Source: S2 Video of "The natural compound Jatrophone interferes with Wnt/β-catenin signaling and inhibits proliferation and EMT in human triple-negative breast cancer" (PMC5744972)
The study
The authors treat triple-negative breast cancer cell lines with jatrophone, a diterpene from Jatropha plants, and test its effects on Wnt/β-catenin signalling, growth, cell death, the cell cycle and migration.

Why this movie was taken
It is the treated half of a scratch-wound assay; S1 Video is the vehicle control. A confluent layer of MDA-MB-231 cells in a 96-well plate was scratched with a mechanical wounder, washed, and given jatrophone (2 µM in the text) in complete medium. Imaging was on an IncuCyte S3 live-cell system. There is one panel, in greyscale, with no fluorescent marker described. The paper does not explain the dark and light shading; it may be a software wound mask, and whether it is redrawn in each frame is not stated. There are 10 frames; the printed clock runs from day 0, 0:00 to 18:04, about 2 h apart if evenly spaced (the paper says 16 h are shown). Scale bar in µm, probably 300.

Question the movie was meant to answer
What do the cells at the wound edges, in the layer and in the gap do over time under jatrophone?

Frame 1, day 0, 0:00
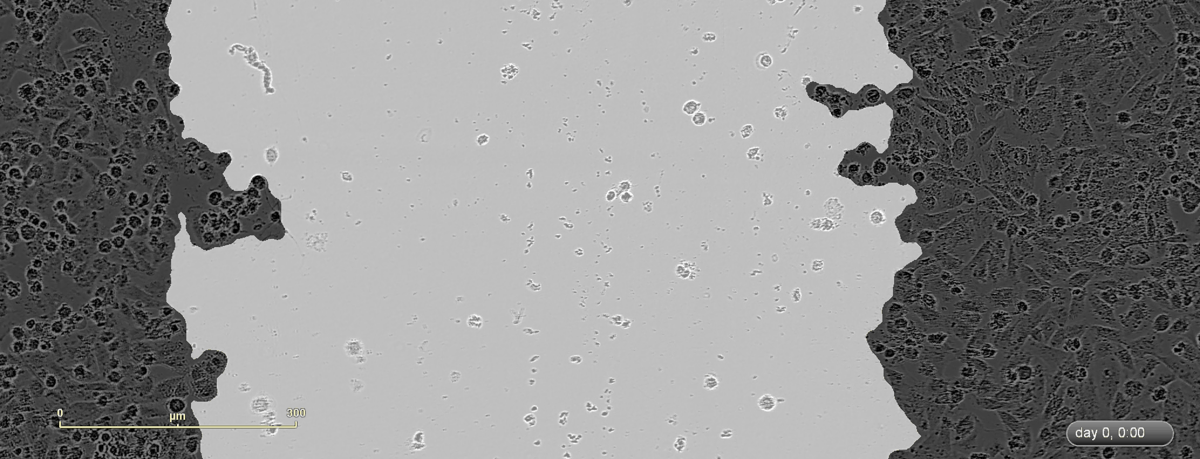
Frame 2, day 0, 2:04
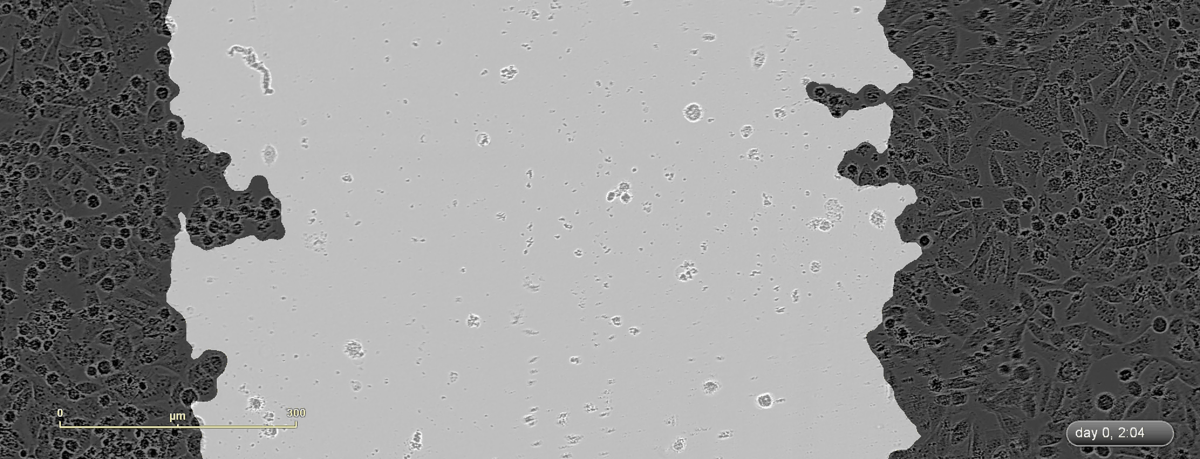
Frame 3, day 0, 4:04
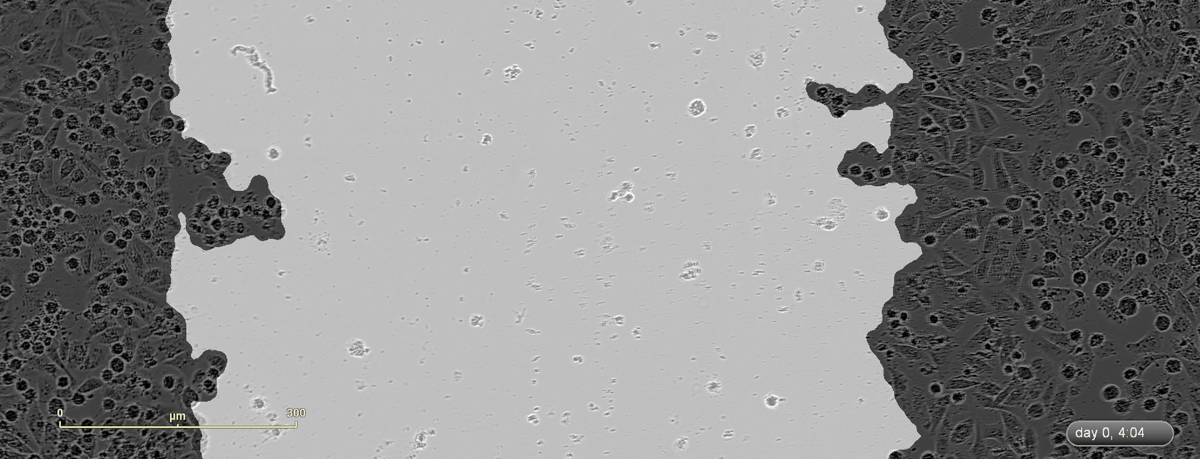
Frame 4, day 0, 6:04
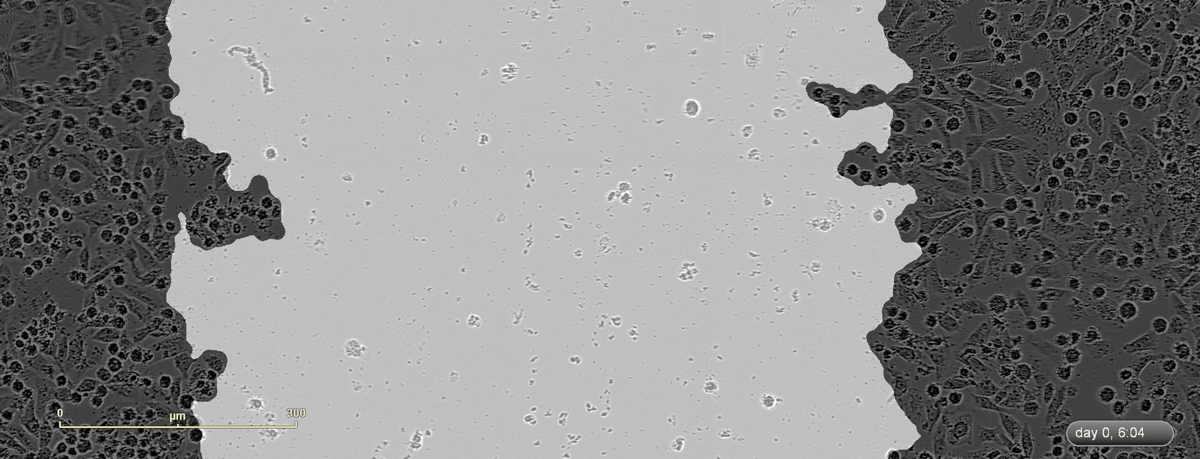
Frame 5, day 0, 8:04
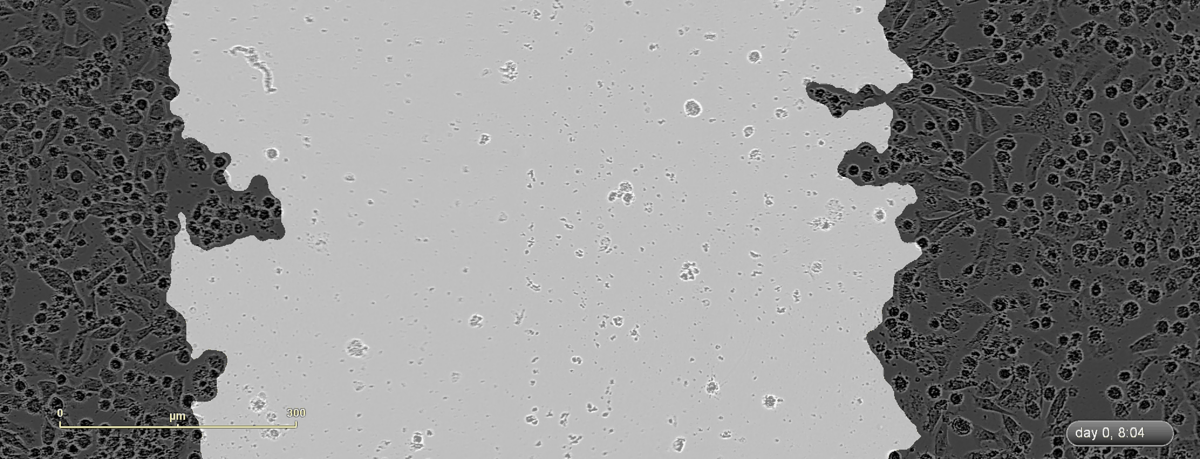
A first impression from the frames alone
The open gap cannot be read as a selective block of migration. Seen: no cell clearly enters the gap in 18 h, but cells far behind the margins also lose their spread shape and end mostly round. Established: a cell that cannot spread or hold adhesions cannot crawl. Inference: this scratch result measures general loss of spreading or toxicity as much as migration, so it does not separately support an anti-migratory action through Wnt.

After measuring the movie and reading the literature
Drug stalls healing while the layer rounds up
In the one jatrophone-treated well filmed, the scratch stays open while cells throughout the layer slow down and many round up, so the open gap is not clean evidence of a specific block on migration, although on one side the failure to advance begins before most cells have rounded.

What cannot be tested comes first: there is one treated well, no viability dye, no washout and no lower dose. Whether the rounded cells are dying, and whether Wnt has any part in it, is untested.

Both halves of the observation are there. In the treated movie no crawling cell is seen in the gap, and the layer behind the scratch changes shape. The dark shading is the first-frame scratch outline, unchanged in both movies, so its stillness says nothing. The control's cells cross it and fill about 60-68% of the neighbouring strip, against about 6% and 14% in the treated well. The treated right strip does rise late, and more so at a looser threshold; I take this for debris, without proof.

Detected round cells go from 90 to 225 in the treated field and stay at 10-29 in the control. On the right, initially flat, density rises about fourfold at the edge and also deeper. The left already had many round cells at time zero, so its later state is weaker evidence. The treated layer also becomes nearly stationary while the control keeps rearranging.

The inference is only partly supported. If rounding alone kept the gap open, it should come first. On the right, rounding is unchanged at 2 h and modest at 4 h, yet control cells are already entering and treated cells are not. A contrast-matched rerun without detected round cells finds right-side patches stiller than control: 41 of 174 highly persistent versus 20 of 190 in the first interval, 52 of 67 versus 22 of 117 by 4-6 h. On the left, two of three early intervals show no difference, and some patches contain bare substrate or streaks. So an arrest before rounding is possible, on one side of one well; it is not established. It would not rescue a selective block either, because the same layer then loses its shape.

All source figures were viewed. Only Fig 6B shows this assay, and it plots the failed closure. The authors call the time point non-cytotoxic; I found no 16 h viability test, and the dose is near the 48 h IC50. The movie does not prove toxicity at 16 h, but it shows a visibly disturbed layer.

The nearest paper opened pairs jatrophone toxicity with slower closure in another breast cancer line, and the general caveat is known. What is left is a measured example in one well. Lower doses with a death dye, nuclear tracking every 10-15 min and washout would decide.

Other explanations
1) Early arrest of still-spread cells, rounding later (about 35%; compatible with the lead explanation). For, right side only: round density at 0:00 and 2:04 is 1.4/1.6/1.1 and 1.8/1.4/1.2 per 10^4 um2, about 3 at 4:04, while the control right strip goes 0.2, 4.6, 16.3% and the treated one 8.3, 6.0, 7.8; contrast-matched patches >=0.6 correlation are 41/174 vs 20/190, 49/97 vs 10/135, 52/67 vs 22/117 in the first three intervals. Against: the left side does not separate in two of those three intervals; sampled patches include bare substrate, streaks and edges of round cells (montage); most treated patches (133/174) are still below 0.6 in the first 2 h; one well, 2 h sampling; no tracked cells.
2) A poor well or scratch damage rather than drug (about 15%). For: many round cells on the left at 0:00, debris in the gap. Against: the initially flat right side rounds progressively; Fig 6B plots failed closure in triplicate.
3) Mitotic rounding or G2/M arrest (about 8%). For: 22.5% G2/M at 48 h. Against: about 4-fold rise on the right edge, cells staying round in place; not excluded without a DNA label.
4) Mask or display artefact (<3%): the mask is fixed but cell shape and gap content do not depend on it.
5) Selective Wnt/EMT migration block in an otherwise undisturbed layer (about 5%). Against: the layer is visibly disturbed.

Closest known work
Nearest: PMC10463460 (opened, passages): jatrophone in MCF-7/ADR cells, IC50 1.8 uM, apoptosis and autophagy, slower scratch closure (28% vs 43% at 24 h; 80% vs 100% at 72 h). Same drug, same pairing of toxicity with slower closure; different line, still images; I found no rounding or motion analysis there.
PMC5744972 (source, opened): same experiment; failed closure and 48 h apoptosis, not linked.
PMC4748257 (opened, passages): scratch assay built to separate cytotoxic from migration-modifying compounds; the general caveat is known.
PMC7991799 (opened, passages): time-lapse scratch assays with microtubule drugs, a defined measuring window and rounded-cell counts to set dose.
PMC4506581 (abstract only): IncuCyte closure mixes motility and proliferation.
Left as new: only the frame-by-frame measurement, in one well, that layer-wide rounding and loss of motion occur within the 18 h the paper calls non-cytotoxic.

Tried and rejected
Fixed contour read as an unmoving cell front: rejected, the control mask is fixed too. Bare area inside the layer as a retraction measure: came out against, the control is equal or higher. Looser gap-texture thresholds: treated right strip reaches 35-39% late, without visible cells entering; confounded by debris and contrast. Motion persistence as an effect of drift: treated frames shift up to about 5 px sideways, within the search range. Persistence as an effect of higher contrast or round cells: contrast-matched, round-cell-excluded rerun still separates on the right, but not in two of the first three intervals on the left, so the claim was narrowed. Hand tracking of individual spread cells was not done; at 2 h spacing identities are uncertain.

